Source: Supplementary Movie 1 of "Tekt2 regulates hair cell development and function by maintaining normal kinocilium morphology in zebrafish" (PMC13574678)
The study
The authors made zebrafish lacking Tekt2, a protein associated with ciliary microtubules, and examined sensory hair cells, cilia, otoliths, hearing and balance.

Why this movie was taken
It is live imaging of the otic vesicle (the developing inner ear), where motile cilia on the vesicle surface and tether cilia of hair cells contribute to otolith formation. Left panel, labelled Ctrl: control embryo. Right panel, labelled tekt2 -5/-5: homozygous for a 5 bp deletion in exon 2, predicted to truncate the protein. The images are greyscale and look like transmitted light, with no visible fluorescent marker. The matching still images are from 30 hours post fertilisation; the age is not stated for the movie itself. Single focal plane, 60x objective. Original recordings: 152 frames in 10 s (15.2 per second), which the authors say is too slow to resolve true beat frequency. This file has 180 frames, so its exact frame timing is unsure. No clock or scale bar.

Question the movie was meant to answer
How do the motile cilia in the otic vesicle, especially near the otoliths, move in control and mutant embryos, and do they differ?

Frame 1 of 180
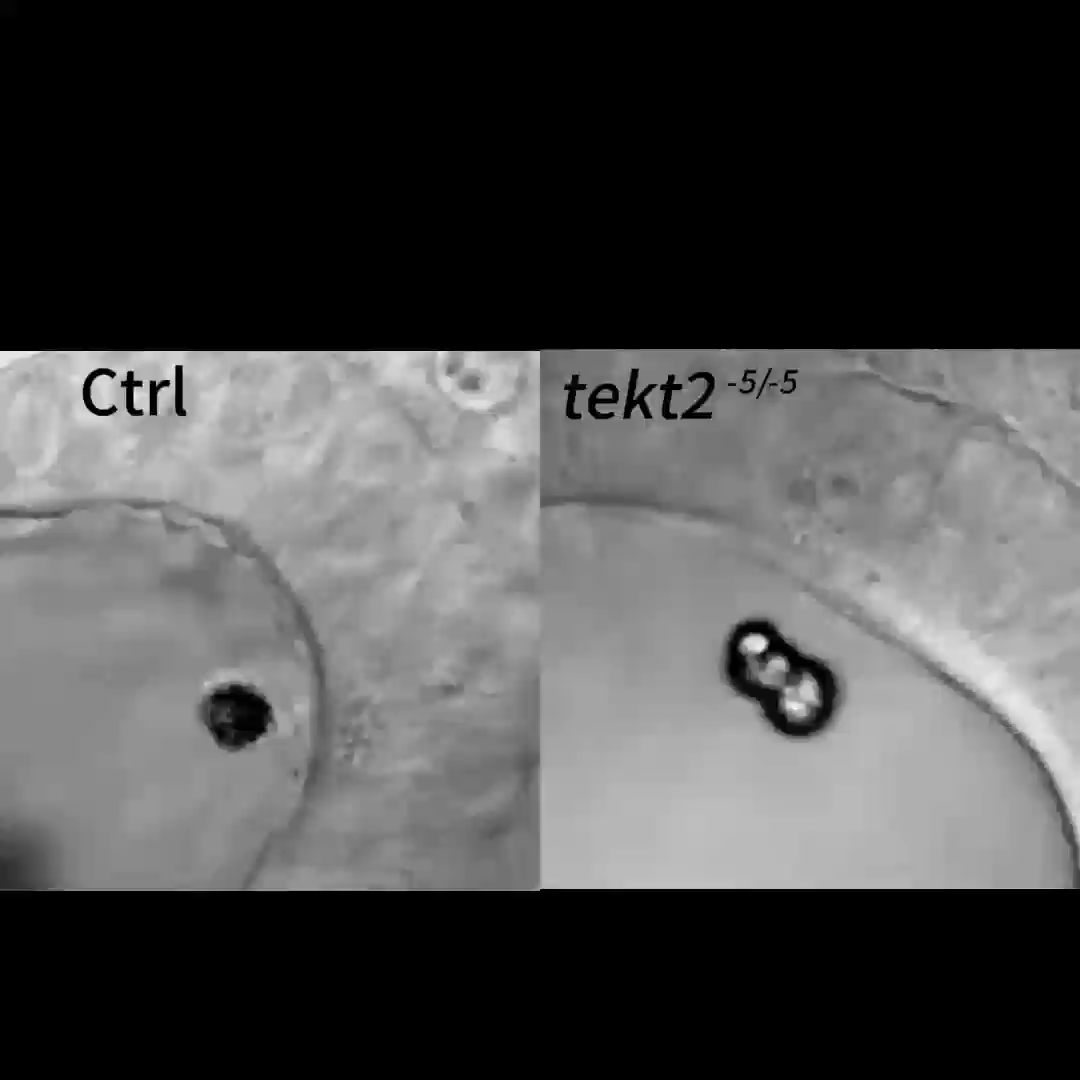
Each panel shows part of an otic vesicle, a fluid-filled sac enclosed by an epithelium. An otolith, a mineralized body on a protein-glycan core, forms in its lumen. In zebrafish, the first hair cells (tether cells) at each end of the vesicle use their kinocilia to capture and hold precursor particles. Motile cilia nearby are thought to stir the fluid, keeping particles dispersed and helping distribute them to the tethering sites, although how much they contribute has been debated. Tektins are filaments that run inside the doublet microtubules of motile axonemes, so losing Tekt2 could weaken or disorganise the beat. The movie tests this.

In the control, a single compact otolith lies close to the epithelium, with faint fine material between them that may include cilia, and the luminal surface bears small irregular projections. The blurred dark body at the vesicle's edge may be the second otolith, out of focus. In the mutant, the otolith mass is two-lobed, as if separate seeds had fused or grown together, and no tether to the smoother-looking wall is visible in this plane. Its bright interior probably reflects focus rather than composition. One frame cannot show beating, so ciliary motility in both embryos remains open.

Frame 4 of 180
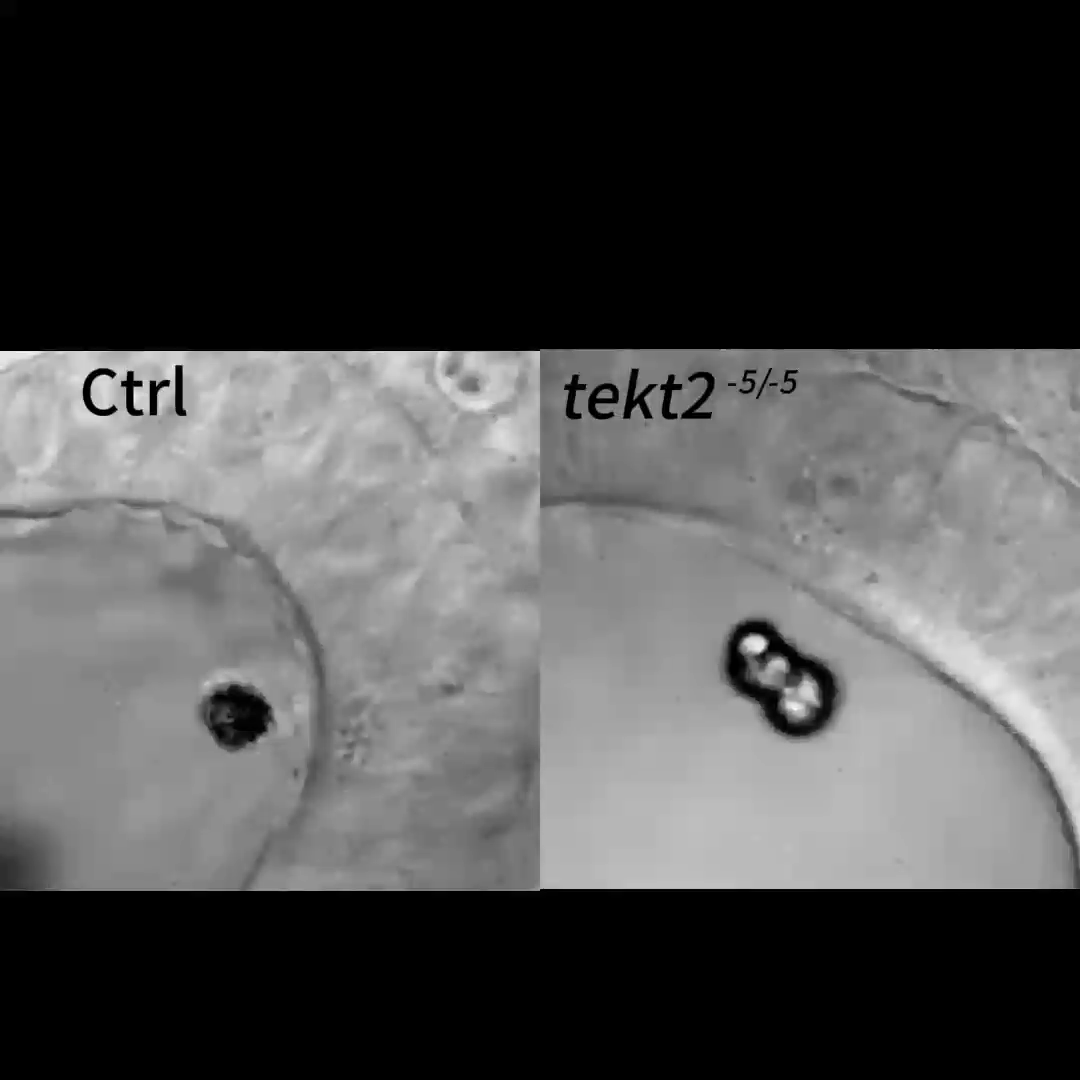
Neither vesicle visibly changes over these few frames, a fraction of a second if the file plays near the original rate. The control otolith stays beside the epithelium and the mutant's two-lobed mass keeps its position and orientation, so no flow or ciliary stroke is moving either one noticeably. That fits bodies held by tether-cell kinocilia, but a large, heavy otolith resting on the epithelium below the focal plane could look just as still, so the mutant's stability does not prove or rule out tethering.

The stillness also says little about beating. Motile cilia in zebrafish generally beat at tens of cycles per second, so at this sampling rate strokes would blur or alias. The fine material beside the control otolith shows no clear displacement, and the mutant wall shows no resolvable cilia. The slightly crisper tissue texture in both panels is compression, not cell movement.

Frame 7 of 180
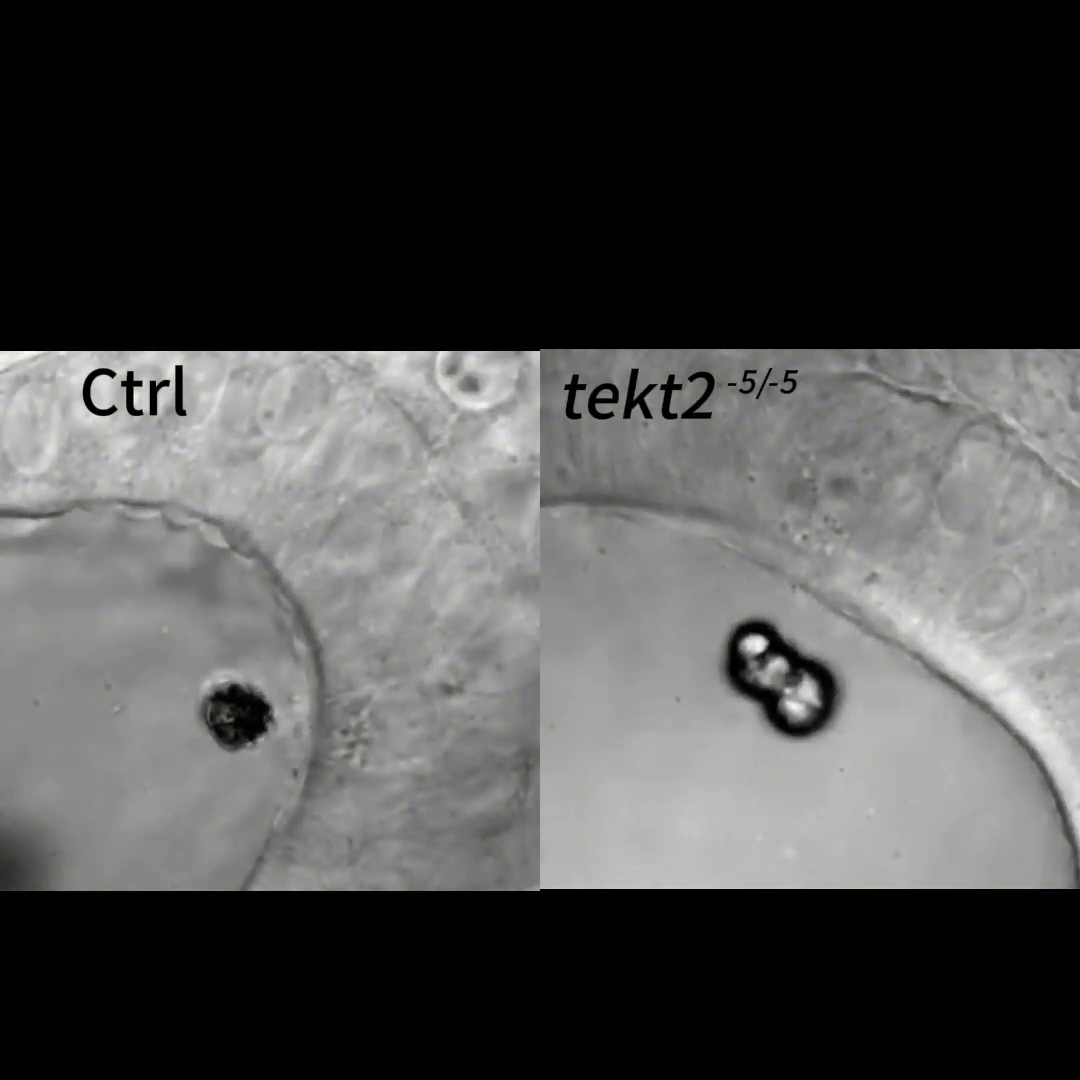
Neither ear shows resolved ciliary movement in this interval. Both otolith masses hold their position and orientation, and the fine material between the control otolith and the epithelium shows no consistent sway.

The clearer image, probably from the file's compression settling, now reveals a few tiny specks in each lumen. They could be unbound otolith precursor particles, which would make them useful tracers of cilia-driven flow. The control specks, however, stay essentially in place once they become visible, and the mutant ones show no clear drift. That gives no sign of strong flow in this plane, but the interval is too short to exclude slow or local stirring, and specks this still may instead be dirt in the optics.

Oval outlines, probably nuclei, are also clearer in the epithelium of both embryos, so the mutant wall looks broadly intact here. Whether loss of Tekt2 alters ciliary beating remains unanswered.

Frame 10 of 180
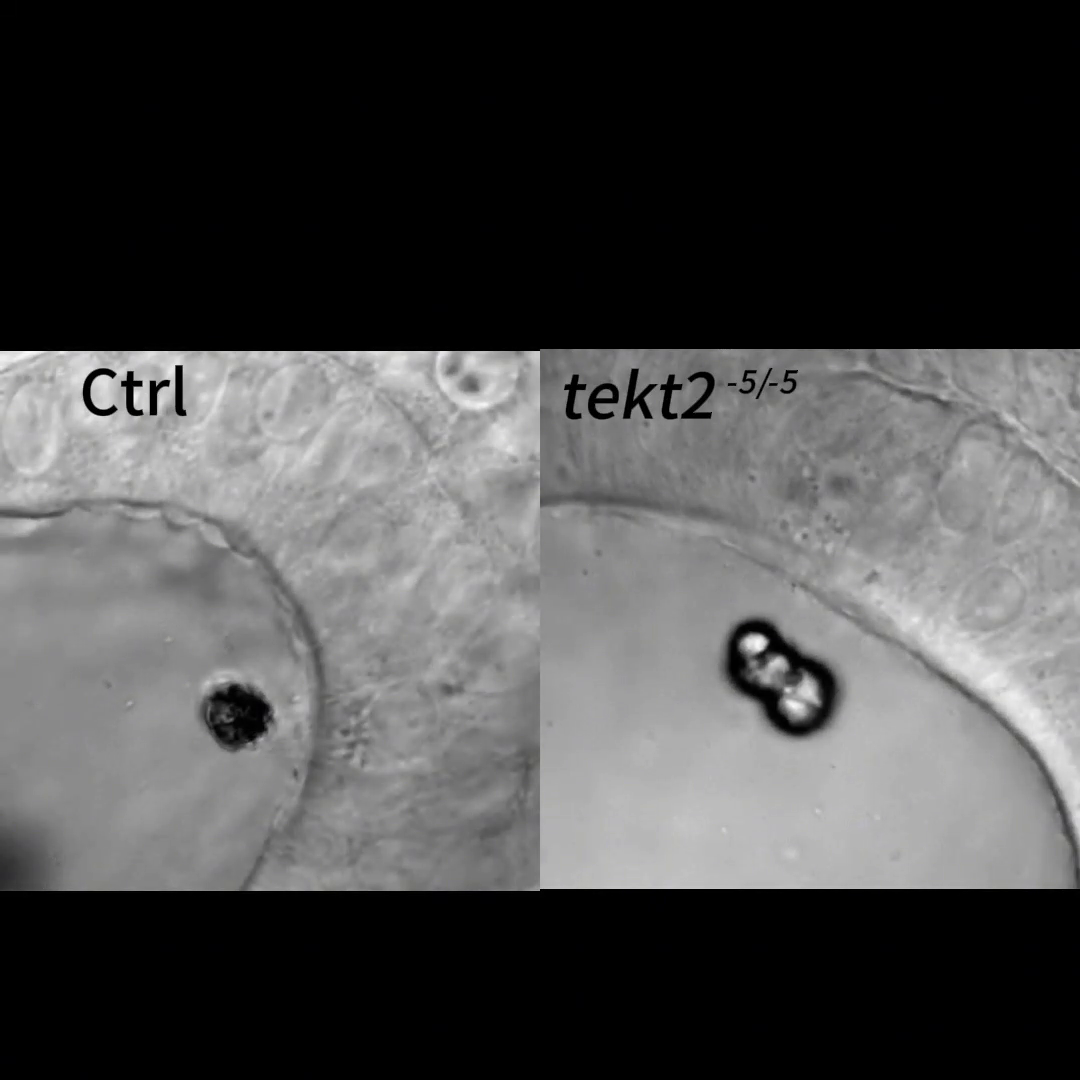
Something thin passes beside the control otolith, in a place where a motile cilium could be. In the fluid between the otolith's underside and the epithelium, a short dark line is distinct in frame 9, after a fainter trace slightly farther from the otolith in frame 8, and has nearly vanished by frame 10. Other work places the few motile cilia of the zebrafish vesicle mainly at its poles, near the forming otoliths, while kinocilia are immotile (PMC3555896). A fast cilium caught in a single image would look like this, but so might a passing particle, and one appearance cannot decide.

The otoliths themselves do not respond. The compact control body and the two-lobed mutant mass keep their position and orientation, and the mutant's lobes keep their alignment with each other, which fits a joined mass better than two loose particles touching.

One tiny speck in the control lumen may have shifted slightly while its neighbours stayed put, as Brownian motion would allow. The mutant specks show no clear drift, and its wall shows no certain movement. Whether losing Tekt2 changes beating is still open.

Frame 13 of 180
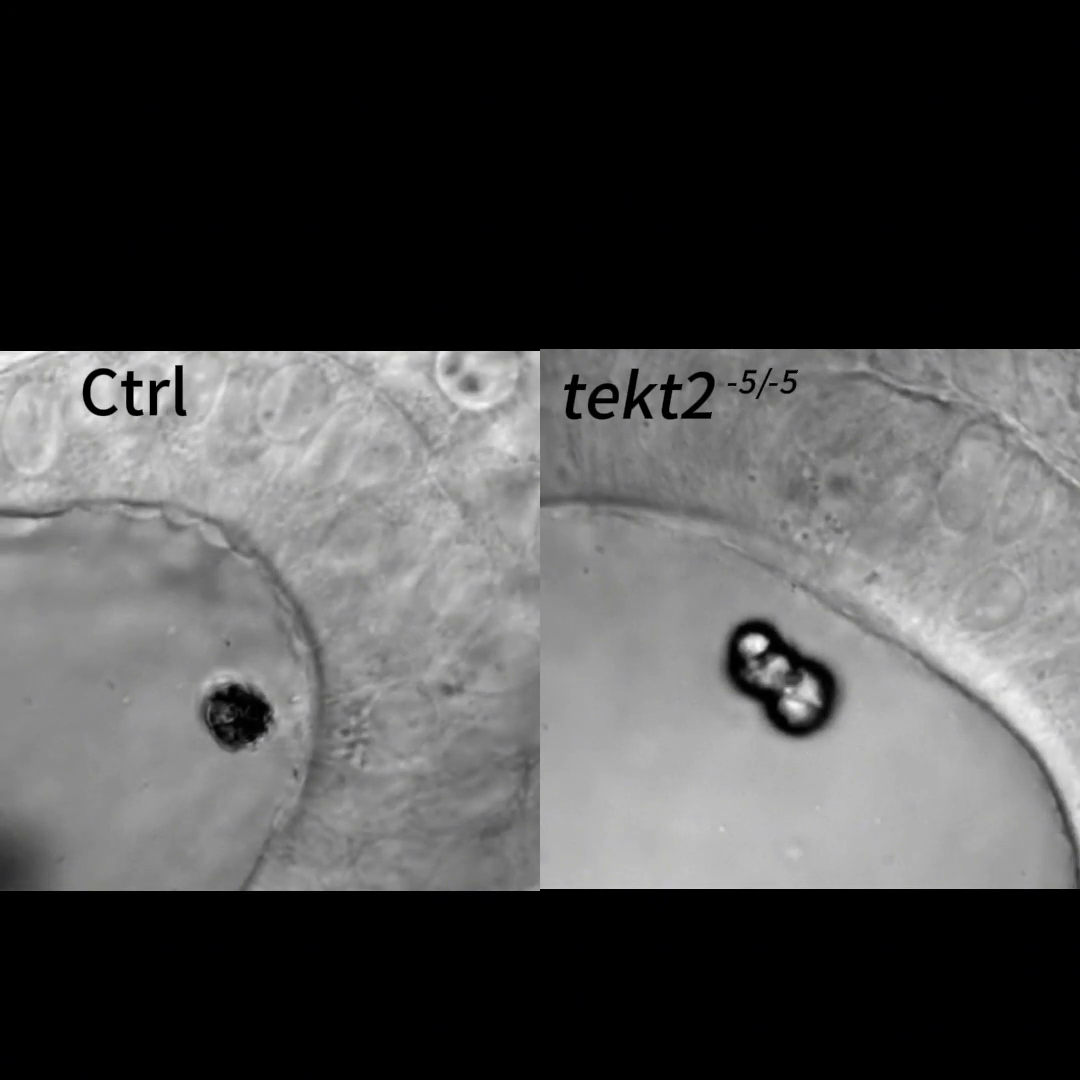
The fluid in both ears probably holds a few freely suspended particles, but nothing here shows it being driven in one direction. In the control lumen, two tiny specks away from the otolith seem to have shifted slightly toward each other rather than along a shared path. That fits independent Brownian jostling better than a steady local current, though steps this small are near the limit of what the file resolves. In the mutant, one faint speck below the two-lobed mass fades from view while its neighbours stay nearly in place. It may have drifted out of the thin focal plane, or compression may have erased it.

Both otolith masses remain fixed, and neither epithelium shows a resolved ciliary stroke. The moving specks slightly weaken the idea that they are all dirt in the optics, but Brownian motion needs no cilia, so they do not yet separate normal from impaired beating.

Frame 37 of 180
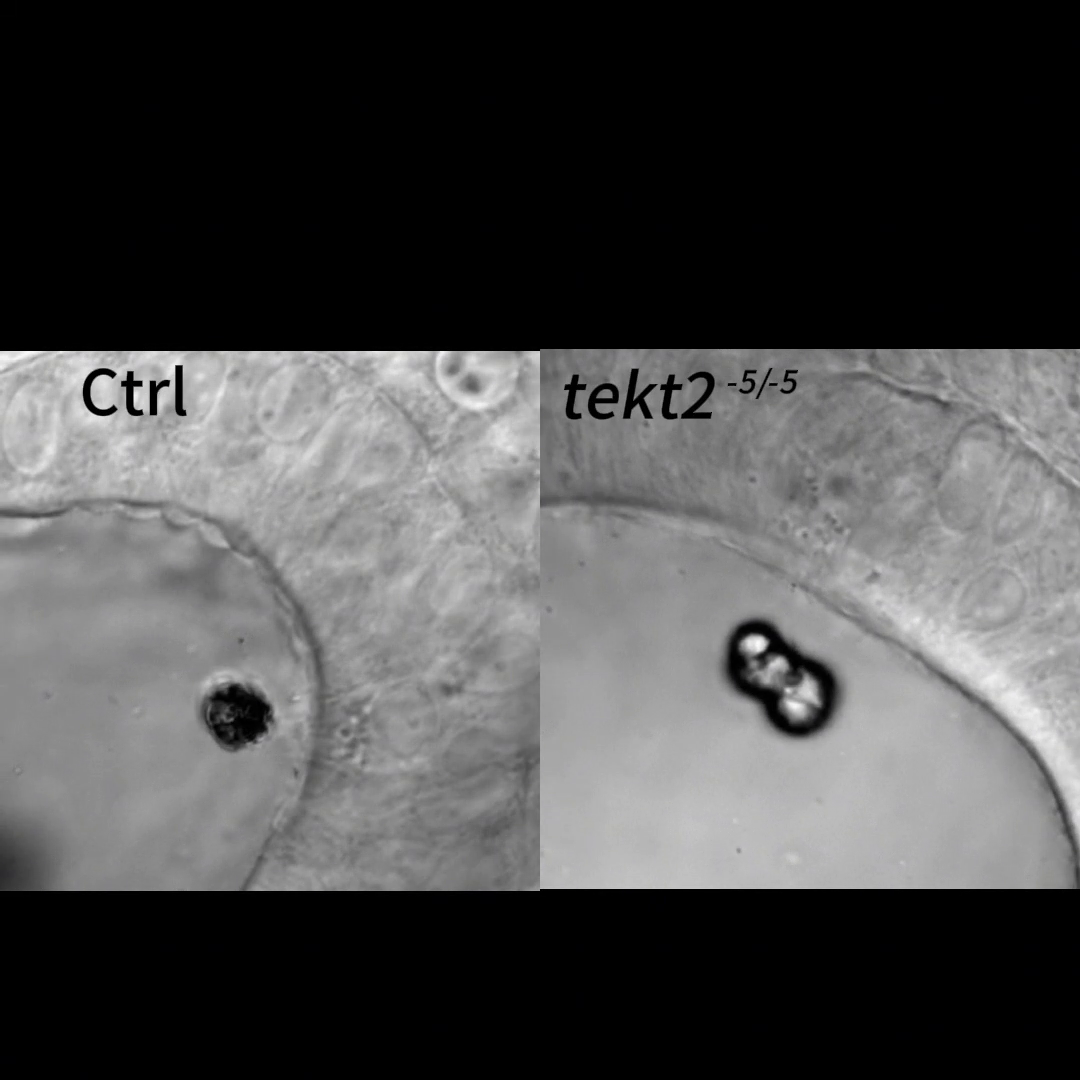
A cilium beside the control otolith is probably beating. The thin dark line returns in the same gap between the otolith's underside and the epithelium at frames 14, 20–21, 28 and 34, and is missing between. From 20 to 21 it lies closer to the otolith, as though sweeping toward it. A drifting particle would not keep coming back to one place, whereas a cilium beating faster than the camera samples would appear only at some phases. The spacing of about six frames is therefore an aliased rhythm, not the beat frequency.

The mutant wall may also carry something motile. A tiny projection on the luminal surface beside the larger lobe is distinct in frames 20 and 24–25 and weak or absent in others. It is close to the resolution limit, so a moving cilium is only likely.

Loose particles wander in both fluids. A dark one is now distinct between the control otolith and the epithelium above it, and another has appeared below the mutant mass. None clearly shares a direction, so any driven flow is weak or local. Both otolith masses stay fixed.

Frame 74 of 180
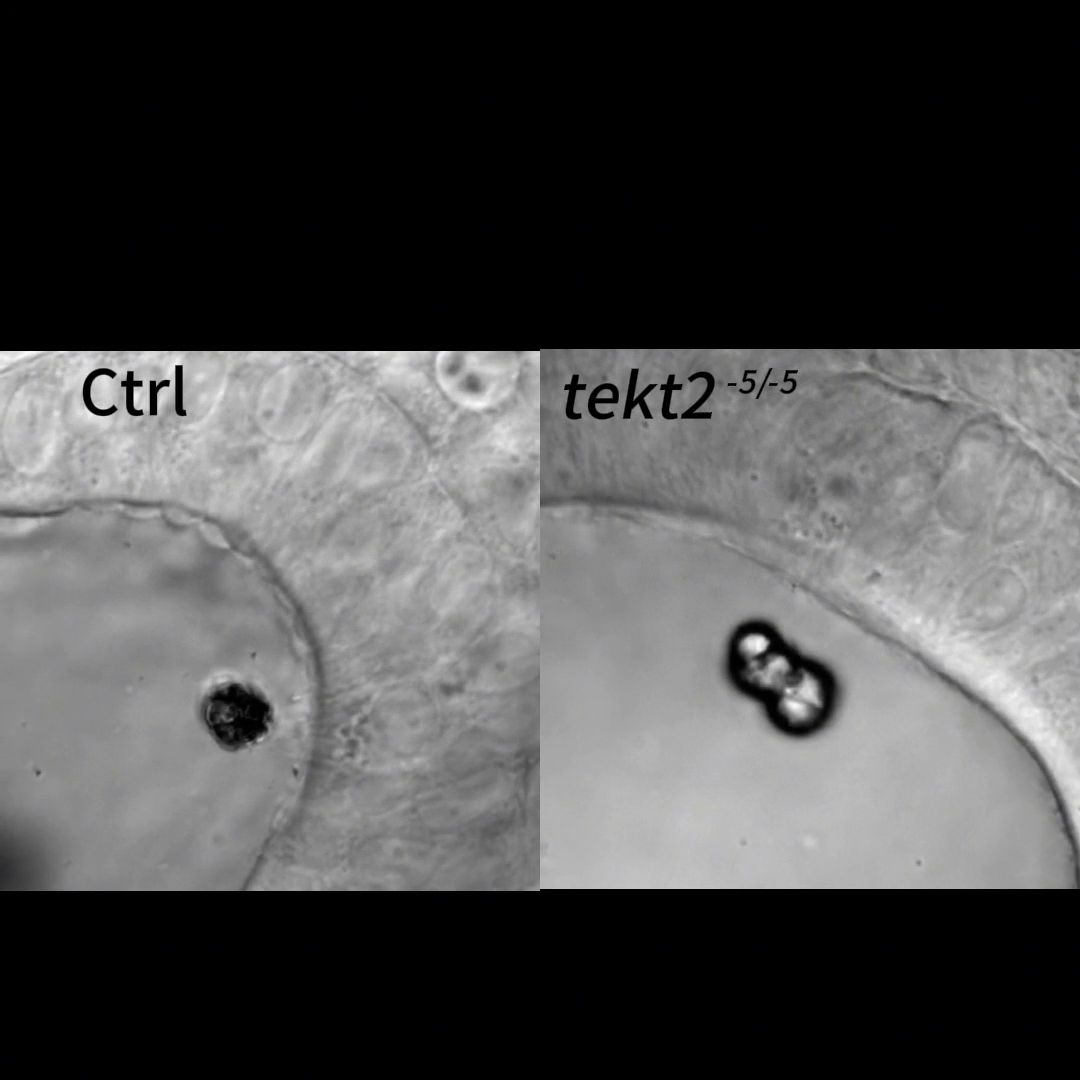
The probable control cilium keeps its rhythm. The line beside the otolith is caught near frames 39–40, 45, 50–51, 56, 62–63, 68 and 73. Where it appears in two images running (39–40, 50–51, 62–63), it lies nearer the otolith in the second. A repeated sweep in one direction fits an aliased ciliary beat and is hard to explain by drifting debris. The apparent direction could itself be an aliasing effect.

In the mutant, the tiny projection beside the larger lobe changes outline, leaning along the wall at frame 41 and pointing more directly into the lumen near 58. This fits a short cilium that still moves, but it shows no rhythm as clear as the control's.

Away from the walls, the mutant's particles jostle. Below the two-lobed mass, a dark particle and a faint one shift one way and then back over a few frames, as Brownian motion would produce, which argues against a strong steady current. In the control, the particle beside the otolith has moved closer to the wall. Any stirring by cilia must therefore be local or weak in this plane. Both otoliths stay fixed.

